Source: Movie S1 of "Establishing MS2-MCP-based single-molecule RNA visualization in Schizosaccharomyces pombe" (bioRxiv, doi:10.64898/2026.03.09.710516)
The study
The authors work with living fission yeast (Schizosaccharomyces pombe). They test promoters and localization signals for MCP, a phage coat protein that binds MS2 RNA stem-loops, as a fluorescent label for tagged RNAs.

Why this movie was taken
It tests one promoter, lon1, against a control. All cells express MCP fused to a nuclear localization signal and tandem StayGold (tdSG, green fluorescent protein); green shows MCP, whether bound to RNA or not. Top panel: cells whose mad2 gene carries 24 MS2 stem-loops in its 3'UTR (mad2-24xMS2) and a C-terminal EGFP made non-fluorescent by mutation. Bottom panel: cells without MS2 stem-loops ("no MS2"). Widefield imaging at 30 °C; fluorescence frames are deconvolved maximum intensity projections of Z-stacks taken every 5 s. The printed clock runs from 0 to 250 s. The frame at 0 s is a grey transmitted-light view showing cell outlines; the last frame is green fluorescence. The earliest fluorescence frames, in which autofluorescence bleached, were removed. No scale bar is visible.

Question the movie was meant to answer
How is the green signal distributed within cells over time, and does it differ between cells with and without MS2 stem-loops?

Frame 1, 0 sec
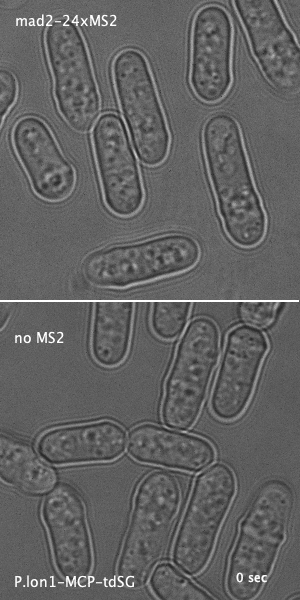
Fission yeast transcribe mad2, which encodes a spindle checkpoint protein, in the nucleus and export the mRNA to the cytoplasm for translation. In the upper cells, each full-length mad2 transcript carries 24 MS2 stem-loops in its 3'UTR. MCP binds such loops as a dimer, so one RNA could gather many tdSG fluorophores and stand out as a moving spot. The nuclear localization signal should draw unbound MCP into the nucleus through importins, leaving the cytoplasm darker. The lon1 promoter sets the MCP supply: too little would leave loops empty, while too much would bury single RNAs in free protein. Cells without MS2 loops reveal where MCP goes, and whether it clusters, without its target. Because the EGFP on Mad2 is non-fluorescent, Mad2 protein should not add signal.

For now, both strains look like intact, growing populations: the rods have smooth outlines and a granular cytoplasm, probably from vacuoles, lipid droplets and other organelles. Their lengths vary, as expected of an unsynchronized culture. One control cell has a notched, banded middle, suggesting septation, and two others lie end to end, perhaps recently divided sisters. The strains show no obvious difference in shape. Transmitted light cannot show MCP, so its distribution and any RNA binding remain unknown here.

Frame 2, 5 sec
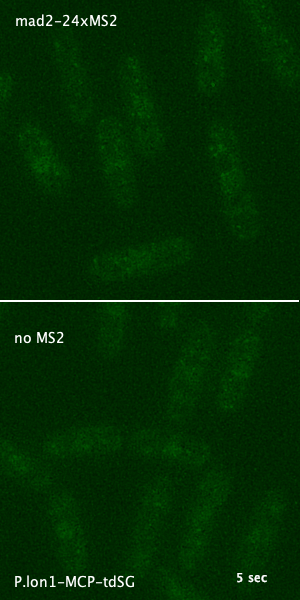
The lon1 promoter appears to supply very little MCP, as both strains glow only slightly above background, and equally so. The signal spreads along most of each rod. In several cells, including the one at the far left of the mad2-24xMS2 group, a broad patch near the middle is brighter, where an interphase nucleus usually lies. Importins may be concentrating some MCP there, but the clearly bright nucleus and dark cytoplasm anticipated earlier are not evident. With so little MCP, residual autofluorescence could make up much of the cytoplasmic haze.

A few small spots already rise above the grain in the mad2-24xMS2 cells, near the upper end of the long right-hand cell and in the short cell above it, and no control cell has one as bright. They may be MCP gathered on single mad2 mRNAs, although the margin over noise sharpened by deconvolution is small. Related work counted only 3 to 4 mRNAs of GFP-tagged mad2 per cell on average, ranging from 0 to about 9 (PMC9340482), so few spots are expected, and scarce MCP may leave many loops empty. A real RNA particle should persist or move traceably between frames, which one time point cannot show.

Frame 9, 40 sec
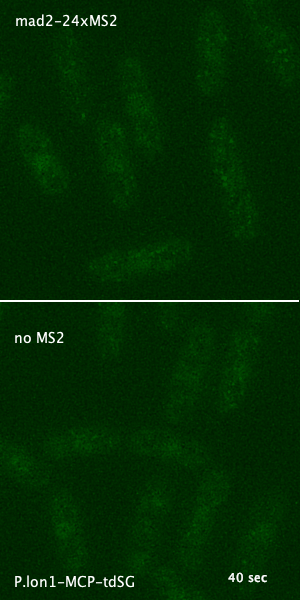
In the mad2-24xMS2 cells, MCP is probably marking a few individual mad2 mRNAs. From 10 s onward small spots rise clearly above the haze, about ten in the field at 10, 15, 30 and 35 s, and most change position or vanish between 5 s time points. In the long right-hand cell, three stand out near the upper end and middle at 10 s. In the upper-left cell, spots near the lower end at 25, 35 and 40 s lie up to a third of a cell width apart. Free mRNA-protein particles could diffuse a micrometre or more in 5 s, so these may be one moving mRNA or several. Spots near cell ends are probably exported, cytoplasmic mRNAs.

One particle behaves differently: in the cell at the upper right corner, a spot holds its place from 15 to 40 s, as if tethered or confined. Its persistence excludes noise, though a fixed autofluorescent granule would look the same.

The no-MS2 cells show about ten times fewer spots of that brightness over the same 35 s, so most of the bright ones depend on the MS2 loops. A diffuse brighter middle persists in the far-left MS2 cell and several controls, supporting weak nuclear enrichment of MCP that needs no MS2 RNA.

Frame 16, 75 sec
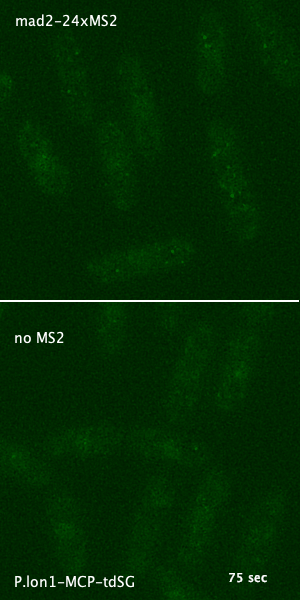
The mad2-24xMS2 cells continue to support MCP marking single mad2 mRNAs: at 75 s, compact spots stand out in several cells at once, including the long right-hand cell, the horizontal cell below and the upper-left cell. In the long cell, a spot recurs near the upper end from 50 to 60 s, and by 75 s others lie further along. These are probably cytoplasmic mRNA-protein particles diffusing, but the 5 s gaps leave their identities uncertain.

The spots almost disappeared at 65–70 s, and their return across cells within 5 s is too fast and too synchronous for new transcription. The strongest grains in the no-MS2 cells weaken and recover in the same frames, so variation in focus and deconvolution is the likelier explanation than any change in the RNA.

The no-MS2 cells stay mostly diffuse, with weak central enrichment in several. One distinct spot near the end of a control cell at 75 s cautions that not every spot is tagged RNA.

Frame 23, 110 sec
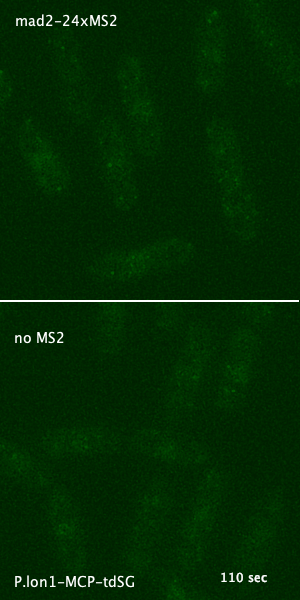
The mad2-24xMS2 cells keep showing faint, short-lived MCP spots, consistent with a few mobile mad2 mRNAs rather than a growing population. In the long right-hand cell, the 75 s spots are weaker by 80 s, and spots at 100, 105 and 110 s lie at different places along the cell. The horizontal cell's cluster near one end is gone by 80 s, and spots appear in its other half at 105 and 110 s. By contrast, the central cell above it keeps a small bright patch near its lower tip from 100 to 110 s. That patch could be mRNA particles slowed or confined there, or an autofluorescent granule. In the short cell at the top, spots along one flank at 100 and 105 s are followed by two near its upper end at 110 s.

The no-MS2 cells remain mostly diffuse with weakly brighter middles. The control spot at 75 s disappears by 80 s, so brief appearance alone does not identify RNA. In another control, two spots flank the bright middle at 105 and 110 s, outside its core, so even spots lasting two frames can form without MS2 loops.

The haze has faded by about a quarter in both strains since 5 s. The equal loss points to bleaching rather than to RNA binding, and it will make late spots harder to detect.

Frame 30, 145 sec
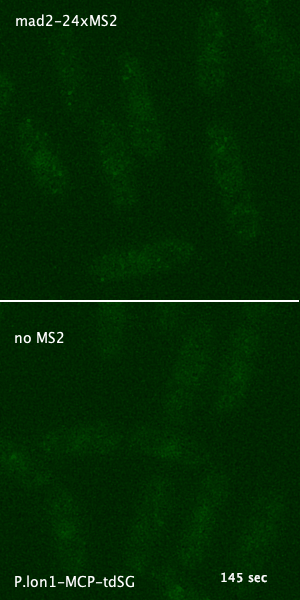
In the mad2-24xMS2 cells, some MCP-tagged particles now hold still long enough to be followed, while others keep moving. A spot at the upper tip of the far-left cell stays in place from 110 to 145 s, and another at the upper end of the short cell at the top does the same. They were not evident in those places at 105 s, which argues against permanent granules. If they are mad2 mRNAs, they are probably anchored or trapped at the cell pole, keeping their MCP for at least 35 s. Beside the second one, brighter spots come and go along the cell's flank, so free and immobile particles seem to coexist.

In the central cell, a spot stays on one flank beside the bright middle from 110 to 130 s; at 135 and 140 s a spot lies about two-thirds of a cell width further along the same flank. This could be one mRNA released after about 20 s, or two different ones. The earlier patch near that cell's tip is gone by 115 s, making a fixed granule less likely.

In the long right-hand cell, an elongated patch in the upper half at 115–120 s is followed by two compact spots near the upper end at 130 s. Two broader spots lie side by side there at 135 s, then fade by 145 s, probably as they leave focus.

The no-MS2 cells show occasional grains but no comparable lasting bright spots. Their weak central enrichment persists.

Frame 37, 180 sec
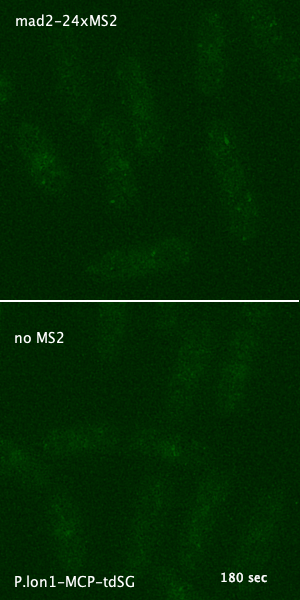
The mad2-24xMS2 cells still hold only a few MCP particles each, consistent with a small standing pool of mad2 mRNA. Bright spots nearly vanish from 150 to 160 s and return in several cells at once at 165 s. Grains in the no-MS2 cells strengthen in the same frame, so focus or deconvolution varied rather than the RNA. Several spots keep their places from 165 to 170 s, including one near the lower end of the short cell at the top and one near the lower tip of the central cell. In the far-left cell, a spot between the bright middle and the lower end stays from 165 to 180 s. The short cell's upper-end spot is still visible at 150 s and again from 160 to 180 s, so a particle may be tethered there or the site may be a granule.

In the long right-hand cell, spots lie near the middle and along the lower flank at 170 s. A spot near the upper end at 175 s is followed at 180 s by a bright elongated one slightly further along, so one mRNA may have lingered and come into better focus; two neighbouring particles would look similar. At 180 s the central cell's spot is on the opposite flank. Spots near cell ends are most likely cytoplasmic mRNAs.

In a no-MS2 cell, a bright central patch stays in place throughout. Its fixed position fits weakly concentrated nuclear MCP better than roaming mRNA.

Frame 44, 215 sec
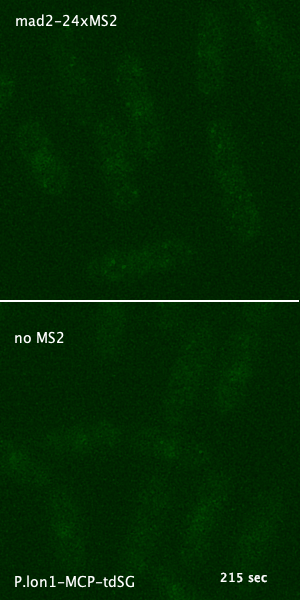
The mad2-24xMS2 cells show their MCP spots in bursts: almost none stand out from 185 to 195 s, several do at 200 s in the long, horizontal and upper-left cells, and they weaken again from 205 to 215 s. Such swings are too fast and too widespread to be gain and loss of mad2 mRNA, so they probably reflect focus and motion of the same small pool. In the long right-hand cell, the bright particle near the upper end is much weaker by 185 s. Spots reappear in that region from 190 to 215 s, but whether they are the same mRNA cannot be told. Near this cell's middle, a spot is clear at 200 s, faint and shifted at 205 s, and present again close to its first place at 210 s. It could be one briefly confined mRNA or successive visitors, in the nucleus or in cytoplasm above or below it. The horizontal cell shows spots in both halves at 200 s and a close pair in its left half at 215 s.

The no-MS2 cells keep their weakly bright middles. The central graininess in one at 180 s has smoothed out, favouring diffuse nuclear MCP over a fixed granule. A spot in the control cell at the left edge at 200 s lies within that cell's bright middle, so it is probably a grain of nuclear MCP rather than an RNA-like particle in the cytoplasm.

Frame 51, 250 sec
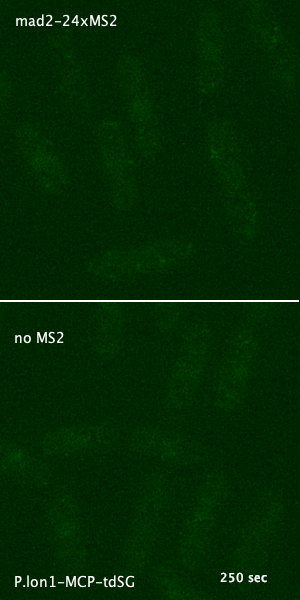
The mad2-24xMS2 cells end with a few MCP-marked particles, probably single mad2 mRNAs, in cells whose haze has lost about 40% of its early brightness. The long right-hand cell shows two bright spots at 225 s. The one near its middle persists, shifting only slightly, through 230 and 235 s and probably to 240–245 s, when a second spot lies beside it. Simultaneous spots suggest at least two tagged mRNAs there. Because the lingering spot lies over the cell's bright middle, it could be nuclear, even a nascent transcript, or a confined cytoplasmic mRNA. The horizontal cell has several spots in its left half at 225 s; a spot near its right end from 235 to 245 s may be one slow-moving, cytoplasmic mRNA. Spots are weaker in both cells by 250 s, more likely from focus or motion than RNA decay within 5 s.

The no-MS2 cells remain mostly diffuse, apart from one brief spot in a cell at the edge of the group at 230 s. In most cells of both strains the extra signal in the middle has faded less than the haze around it. That suggests the middle is mainly nuclear MCP, while much of the cytoplasmic haze may be autofluorescence, which bleaches faster. The lon1 promoter thus seems to supply little MCP, yet enough to reveal MS2-dependent particles; dim or sparsely bound mRNAs could still be missed.

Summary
In both strains, the lon1 promoter supplies little MCP, and the nuclear localization signal should draw unbound MCP into the nucleus. In mad2-24xMS2 cells, each full-length mad2 mRNA offers 24 loops that can gather MCP into a spot. A few spots already rise above the haze at 5 s and are clear by 10 s. They are seen best at 10, 35, 75, 130, 165, 200 and 225 s; between these they dim across cells, and grains in the controls tend to dim with them, so this is mostly imaging variation. Most spots move or vanish within one or two 5 s intervals, and many lie near cell ends, so they are probably single, exported mRNAs diffusing through the cytoplasm. A few stay put, notably at the tips of the far-left cell and of the short cell at the top from 110 to 145 s. No-MS2 cells stay mostly diffuse with weakly bright middles. Haze falls steadily by about 40% in both strains, and fewer spots reach a fixed brightness late on. Relative to the haze, spots do not decline, so there is no sign of mRNA loss.

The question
The movie answers this mainly through the spots. In both strains, the diffuse signal is equally faint, spread along the cell and stronger in the middle, where the nucleus usually lies. The mad2-24xMS2 cells additionally show a few mobile spots from the start. Per cell area, bright spots are about 4 to 13 times more frequent than in no-MS2 cells, depending on how bright a spot must be. Spots that hold their place for 15 s or more appear only with MS2 loops at moderate brightness. This supports MS2-dependent labelling by lon1-driven MCP. Faint grains are common in both strains, and controls made brief bright spots, for example at 75, 110 and 230 s, so a single spot in a single frame does not prove an RNA. Without a nuclear marker or an independent RNA label, labelling completeness is not established.

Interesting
First, MCP's central enrichment is weak despite its nuclear localization signal, but the haze may hide its true strength. From the first to the last 50 s, the extra signal in the middle fell by 2–27% in eight of ten cells, while the rest of each cell lost 33–42%; the other two cells lost more from the middle. StayGold is exceptionally photostable under widefield light (PMC10918099), so much of the cytoplasmic haze is probably autofluorescence. In the sister movie with the cdc2 promoter, where cells are brighter, similar central patches are distinct. Confidence is moderate. A nuclear-envelope marker and a strain lacking MCP would test this.

Second, mobile and immobile particles coexist. Six moderately bright spots in mad2-24xMS2 cells stay within about an eighth of a cell width for at least 15 s, and two last 35 s or longer at cell tips. Anchoring at the pole, crowding or translation on polysomes could slow mRNAs; a few could be granules, though they appear and disappear. Confidence is moderate that they are real, low on the cause. Faster single-plane tracking, with and without a translation inhibitor, would test this.

Third, the long right-hand cell shows the most bright spots, about two per frame, whereas several cells average fewer than one. Fixed-cell counts for mad2 and related checkpoint genes already show more mRNAs in larger cells on average, with wide, nearly Poisson variation (PMC9340482). Length is not the whole story here, as the short cell above it has almost as many per area. Chance and focus may explain the rest. Counting live spots and then FISH spots in the same cells would show how many mRNAs the label misses.

